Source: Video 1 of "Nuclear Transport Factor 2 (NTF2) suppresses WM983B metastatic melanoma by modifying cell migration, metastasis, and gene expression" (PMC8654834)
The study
The authors vary the level of NTF2, a nuclear transport protein, in the human metastatic melanoma line WM983B using a doxycycline-inducible construct, and test what this does to cell behaviour, nuclei, gene expression and tumours in mice.

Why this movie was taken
It is the wound healing assay on "NTF2 low" cells, the untransfected parental WM983B line; a companion movie shows cells induced to express more NTF2. Cells were grown to a confluent layer on collagen-coated chambered coverslips, scratched with a pipette tip (from the text, probably the wider P20 tip), given fresh medium and filmed at 37 °C and 5% CO2. Single bright-field view, no fluorescent marker; the scratch runs top to bottom. Cell division was not blocked. The legend says filming lasted twelve hours; Methods say one image every 5 min, which does not match 106 frames exactly, so the interval is uncertain. No clock or scale bar is seen in the two frames checked.

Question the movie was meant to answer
How do the parental cells behave at the edges of a scratch, and how does the open area change over time?

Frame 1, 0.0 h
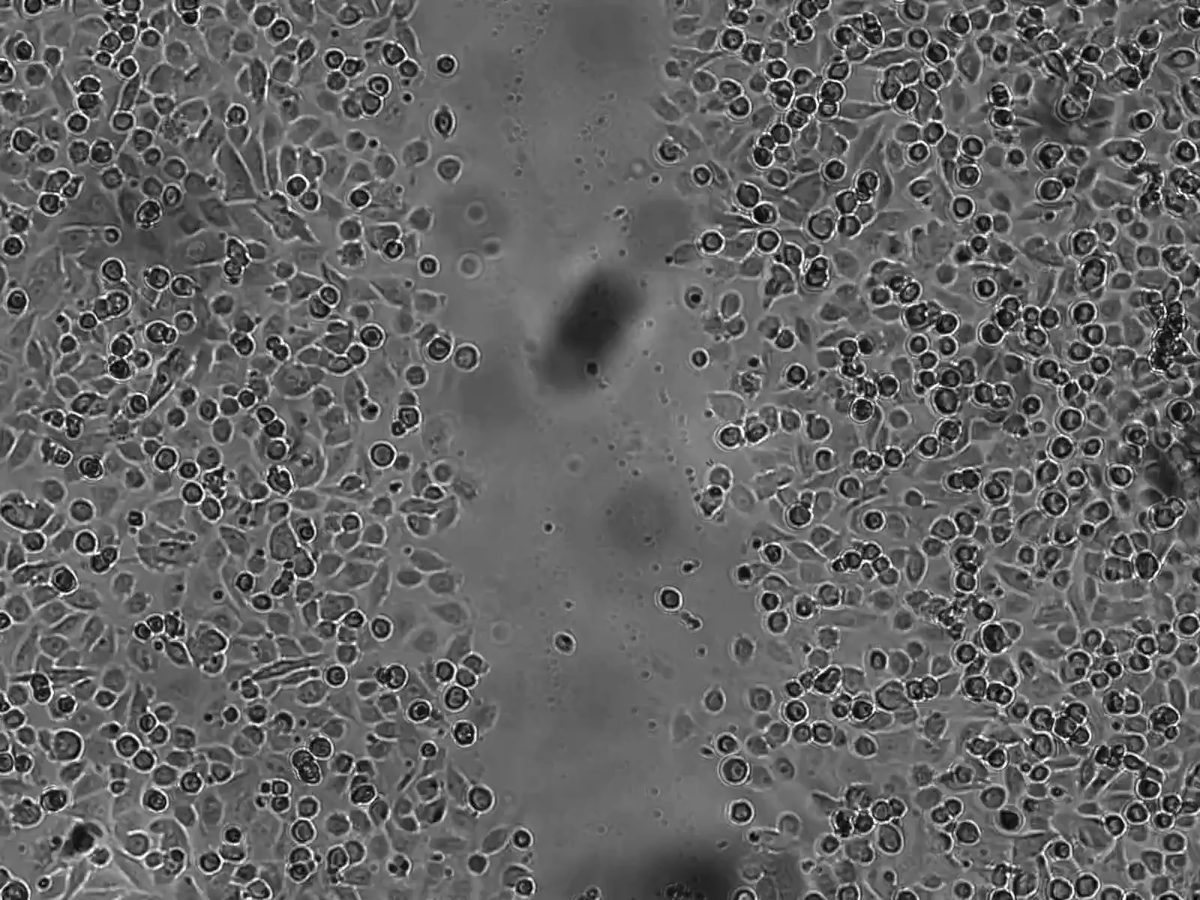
Human metastatic melanoma cells (WM983B) form a crowded layer on collagen, and the scratch has just stripped a lane of them away, leaving free substrate between two living margins. Melanoma cells generally crawl by pushing out actin-rich lamellipodia, gripping collagen through integrins and pulling the rear forward with actomyosin. Lost contact on one side usually biases that protrusion toward the gap. These parental cells have low NTF2, the carrier that returns Ran-GDP to the nucleus and so helps sustain and tune nuclear transport. The movie sets the baseline for asking whether raising NTF2 alters migration. Because division was not blocked, proliferation could also help fill the space.

At this moment the wound is open, spanning roughly a fifth of the field, with only a few isolated round cells and fragments inside it. The margins are ragged, and many border cells are rounded or compact, with few broad protrusions into the lane, so organised advance has not visibly begun. Behind them, flat polygonal and spindle-shaped cells lie beneath or among many round, refractile ones. Those round cells are probably a mixture of mitotic, loosely attached, and dying or scratch-dislodged cells; a single unlabelled frame cannot separate them.

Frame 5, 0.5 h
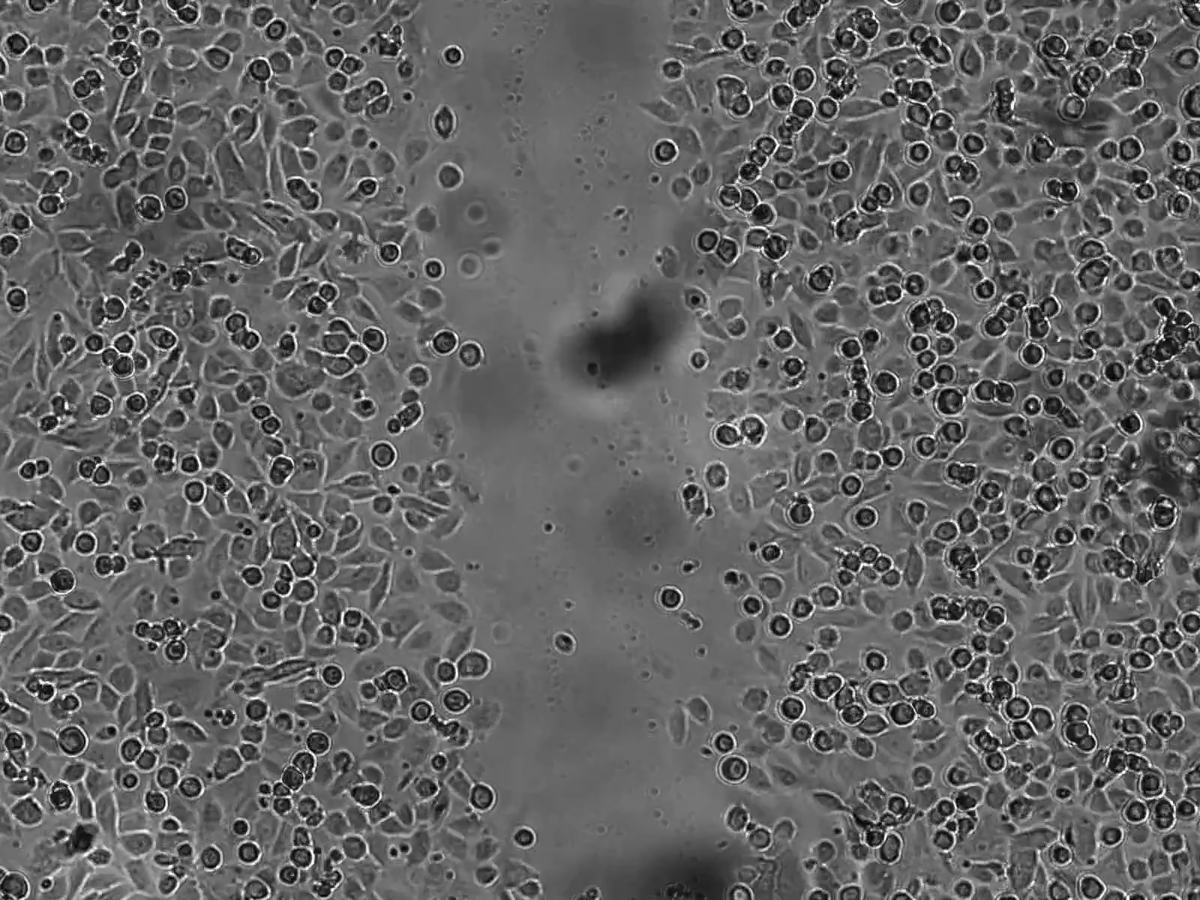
The two margins have barely advanced in this first half hour, so the wound is still essentially as wide as when it was made. The border cells are probably still recovering from the scratch: before a melanoma cell can crawl into free space, it has to re-grip the collagen and rebuild a protrusive front.

Small local changes do appear. On the right margin, a few flat cells reach slightly further into the lane, and a granular pair that was in contact has separated, one partner now sitting nearer the gap. These shifts are individual and differ from cell to cell, with no continuous front moving forward.

Behind the edges, many round cells change position and regroup over a flat layer that keeps its general arrangement. That favours weak attachment for many of them, with drift in the medium or movement of the cells below probably shifting them. The few round cells inside the lane stay put and do not spread, so they add nothing to closure yet.

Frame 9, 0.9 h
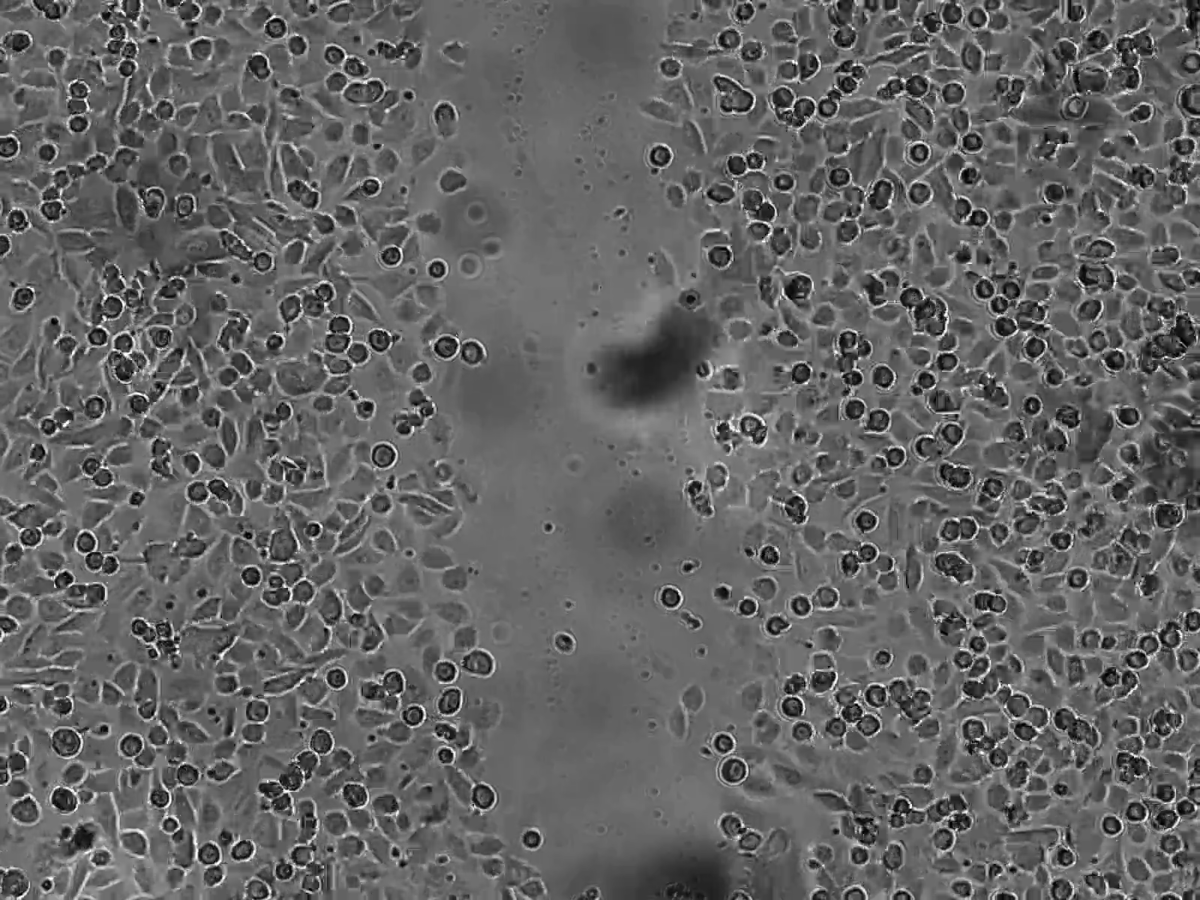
The border cells are beginning to respond one by one, but the wound stays essentially as wide as at 0.5 h. On the left margin, two rounded cells near the top become irregular and pointed, a change that fits early re-spreading on collagen, probably through new actin-driven protrusion and adhesion. On the right margin, a compact cell stretches into a thin spindle without clearly moving farther into the lane. These shape changes suggest that polarity and grip are being rebuilt before much crawling occurs, and neighbouring cells are not advancing together as a sheet.

At the middle of the right margin, one of two touching round cells turns lumpy and granular while its partner stays smooth and round. This looks like blebbing, probably from apoptosis or scratch damage, though no death marker confirms it. Farther back, round cells continue to regroup over a largely stable flat layer, supporting weak attachment for many of them.

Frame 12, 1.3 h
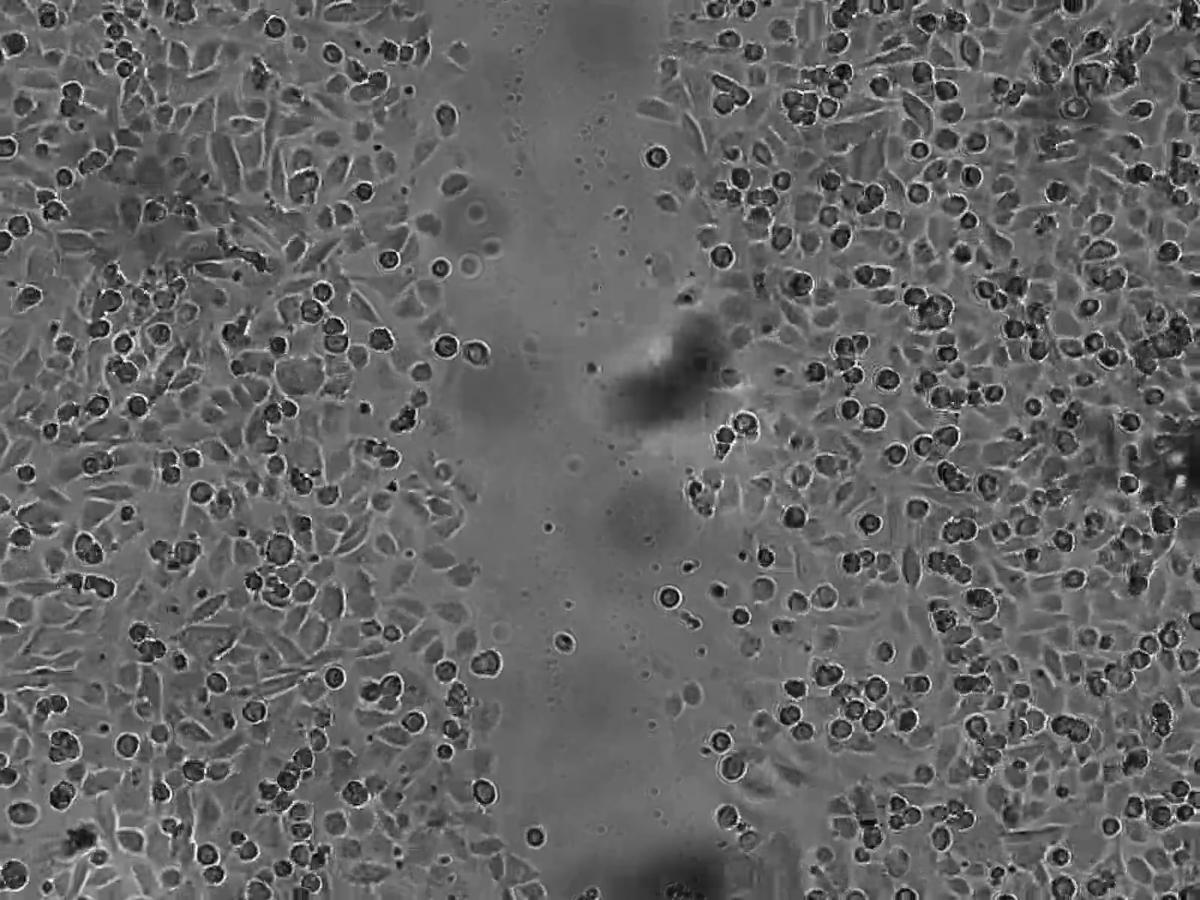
The border cells are still testing their grip rather than migrating, and the wound is about as wide as at 0.9 h. On the upper right margin, one flat cell holds a pointed extension slightly into the lane. Lower on the same margin, a stretched cell shortens and rounds up beside its neighbour. Early extensions can evidently be lost again, probably when new adhesions fail to hold against actomyosin contraction. On the upper left, the cell that had become pointed is now a smoother oval, so my reading of it as early re-spreading was premature.

Just behind the right margin, two refractile round cells gradually lose their bright rims. They may be flattening onto collagen, although a focus shift or declining health could look similar. The suspected blebbing cell draws into a smaller, lumpy body beside its round partner, which is consistent with death but does not prove it. The isolated round cells inside the lane still neither spread nor crawl.

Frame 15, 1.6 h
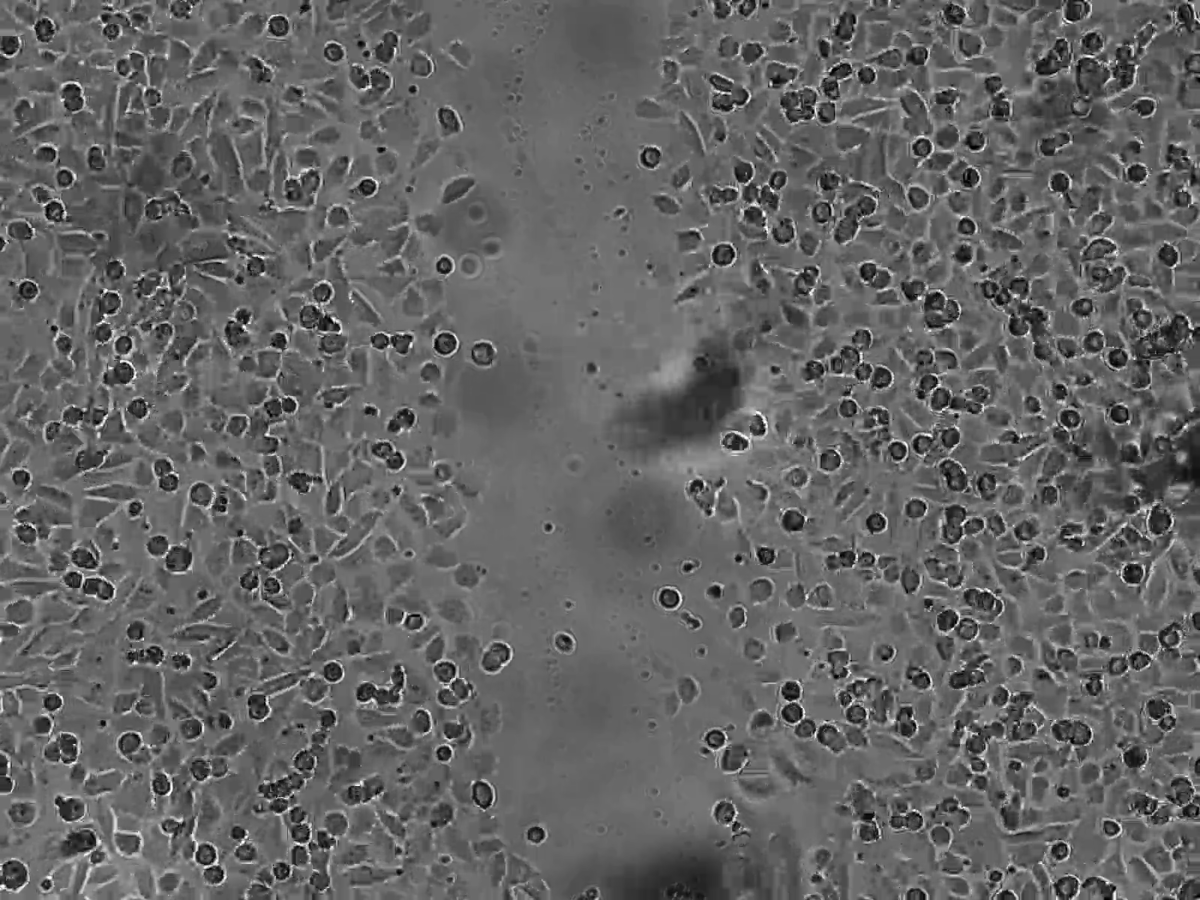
The border cells are regaining a polarised shape, but this has not yet become closure: the gap is about as wide as at 1.3 h. On the upper left margin, two oval cells stretch into pointed forms, so the early re-spreading I withdrew at 1.3 h is plausible again, as a reversible process. On the right margin, a small compact cell lengthens steadily into a spindle slanting into the lane, and a flat cell just above it becomes distinct at the edge. Elongation that builds over several frames suggests that actin protrusion and new adhesions are beginning to hold against contraction, although each cell acts alone.

The suspected dying cell has drawn its lumpy outline into a smooth, compact oval without breaking apart, which weakens the apoptosis reading; recovery from scratch-induced blebbing is also possible. On the lower left edge, a round body now looks clearly two-lobed, either a division or two touching cells resolving.

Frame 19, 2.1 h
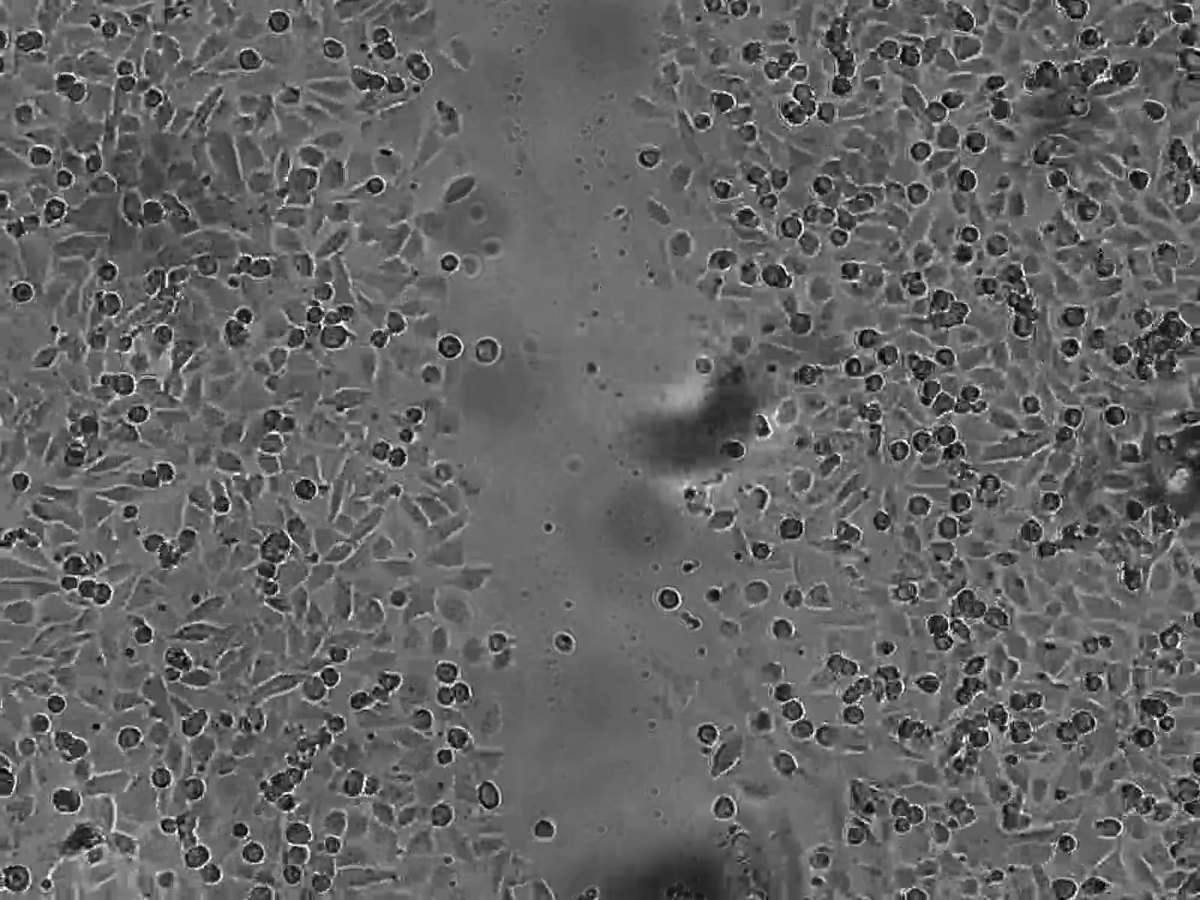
The border cells keep converting from rounded to spread one at a time. The gap has changed little since 1.6 h, but small gains have added up: it is now roughly a tenth narrower than at the start. On the lower right margin, a rounded oval cell stretches into a pointed spindle, and on the left margin just below mid-height a flat cell shows a broader edge reaching slightly into the lane. These changes fit actin protrusion with new collagen grip, but the cells remain largely in place. The slanting spindle I followed on the upper right can no longer be made out; it may have flattened or retracted, so its gain was not clearly lasting.

Behind the right margin, a refractile round cell first loses its bright rim, then elongates. That order supports re-spreading for this cell, rather than death or a focus shift.

The two-lobed body on the lower left edge parts at about 1.9 h. One lobe remains a compact round cell at the lane edge, while the other loses its rim and lies beside it as a paler, tapered body, probably flattening. Two cells letting go of each other and a division whose daughters spread at different speeds both remain possible. Round cells isolated in the lane still do not spread.

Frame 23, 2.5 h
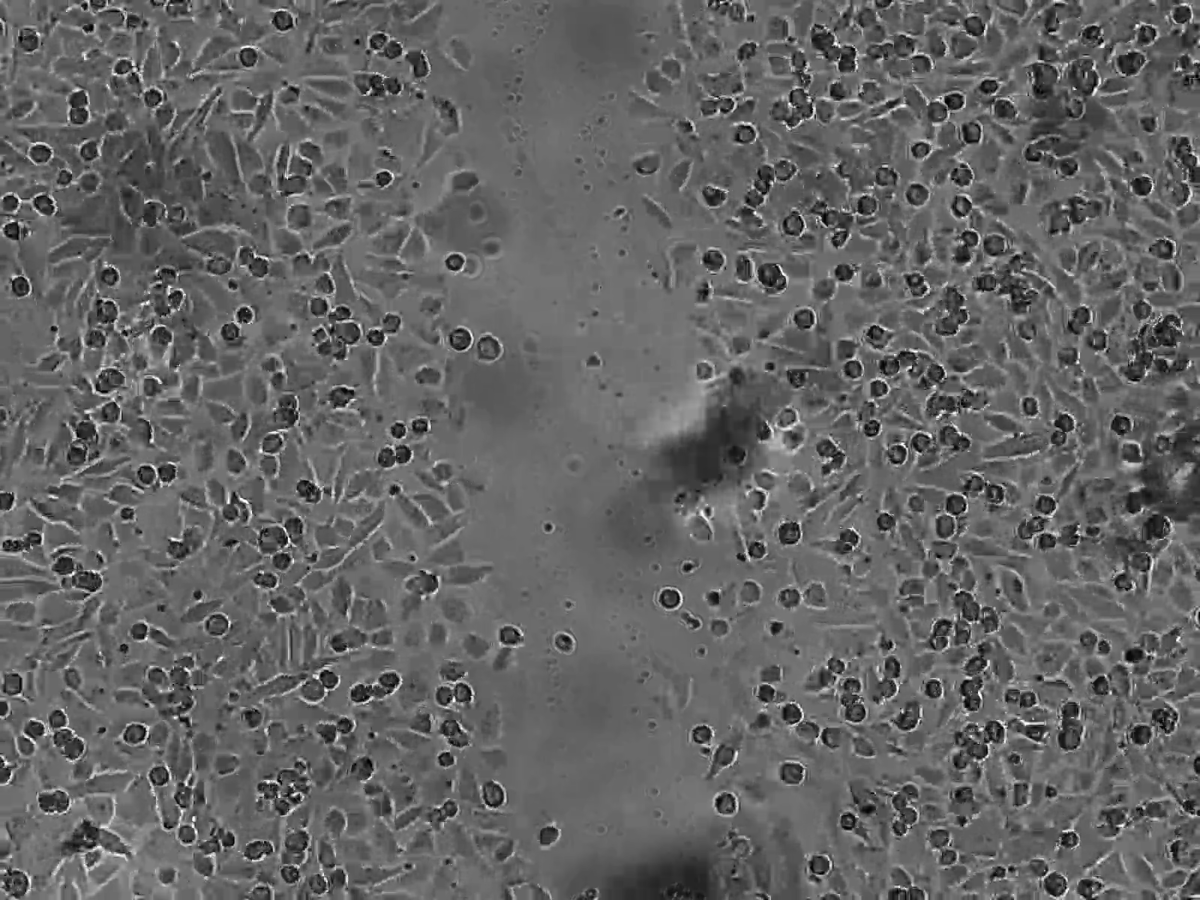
The margin cells are still re-spreading one by one, and the gap stays about as wide as at 2.1 h. On the upper right margin, a round refractile cell keeps its bright rim for most of the interval, then loses it within a frame or two and becomes a pale, flatter body. A little lower, an oval cell steadily draws out into a longer, curved outline along the edge rather than across the lane. Both changes fit new collagen adhesions letting actin protrusion flatten the cell, though a late rim loss alone could also reflect failing health.

Shape gains remain reversible: on the upper left margin a slanted spindle becomes shorter and blunter, and the lower right spindle looks slightly smaller, probably because contraction is outpacing adhesion there.

One round cell at the left edge shifts toward its neighbour without spreading, more like loose attachment than crawling. Round cells isolated in the lane remain unspread. Grip is therefore improving in some cells without yet producing directed migration.

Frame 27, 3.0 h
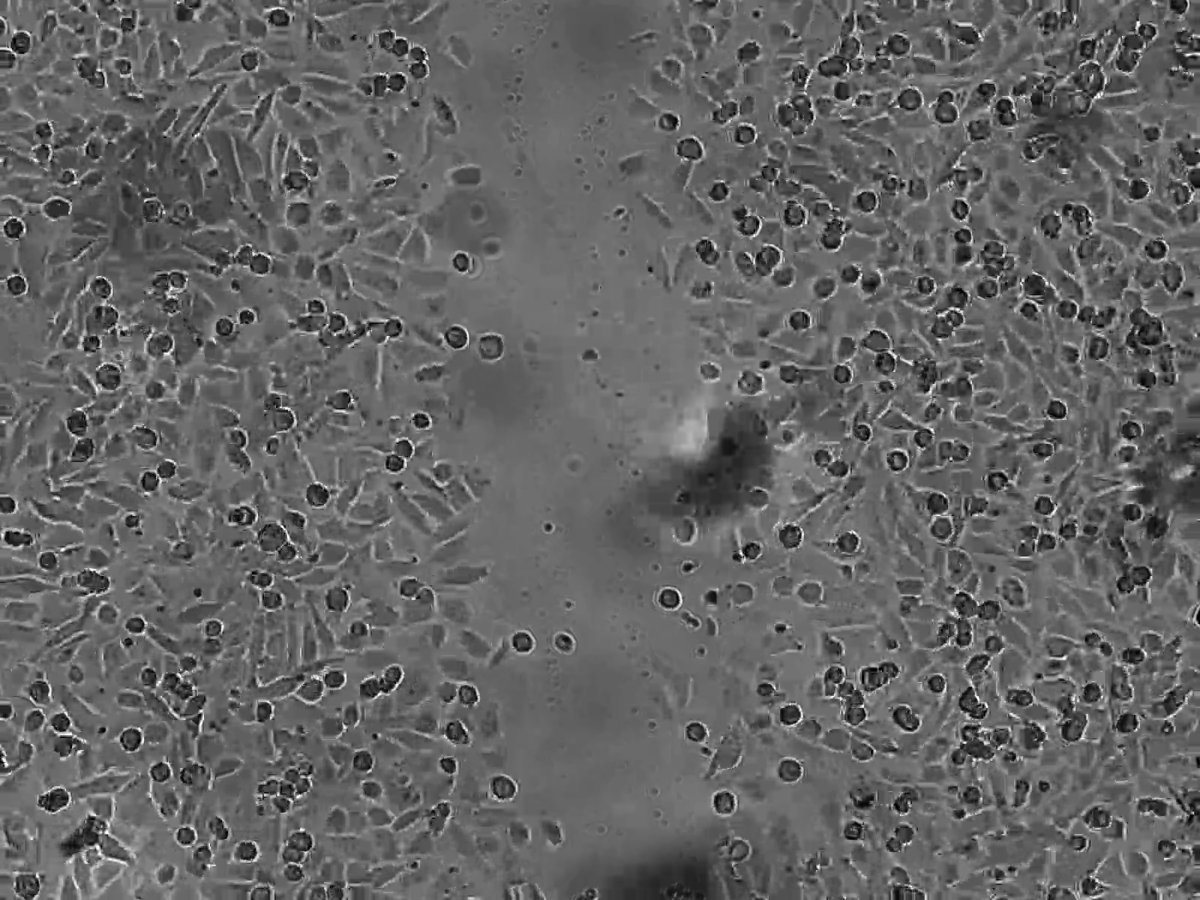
The border cells are gaining grip and making small individual excursions, but the wound is still about as wide as at 2.5 h. On the left margin near mid-height, flat cells extend slightly farther toward the free collagen, as expected if actin protrusion is starting to outlast contraction. The lower right spindle that had looked smaller becomes longer and broader again, so its contraction was temporary.

On the upper right edge, a rounded cell with a bright rim appears quickly beside a thin, attached process, then stays there. A spread cell rounding up for mitosis is possible, but so is retraction or a loose cell settling; no division is visible.

Farther behind that margin, a dark round cell turns pale and oval over successive frames, and a round cell at the lower left edge also loses its strong rim. Both probably begin to flatten, though loss of viability could look similar. Below mid-height on the left, one round cell shifts slightly into the lane without spreading, more consistent with loose attachment than effective crawling.

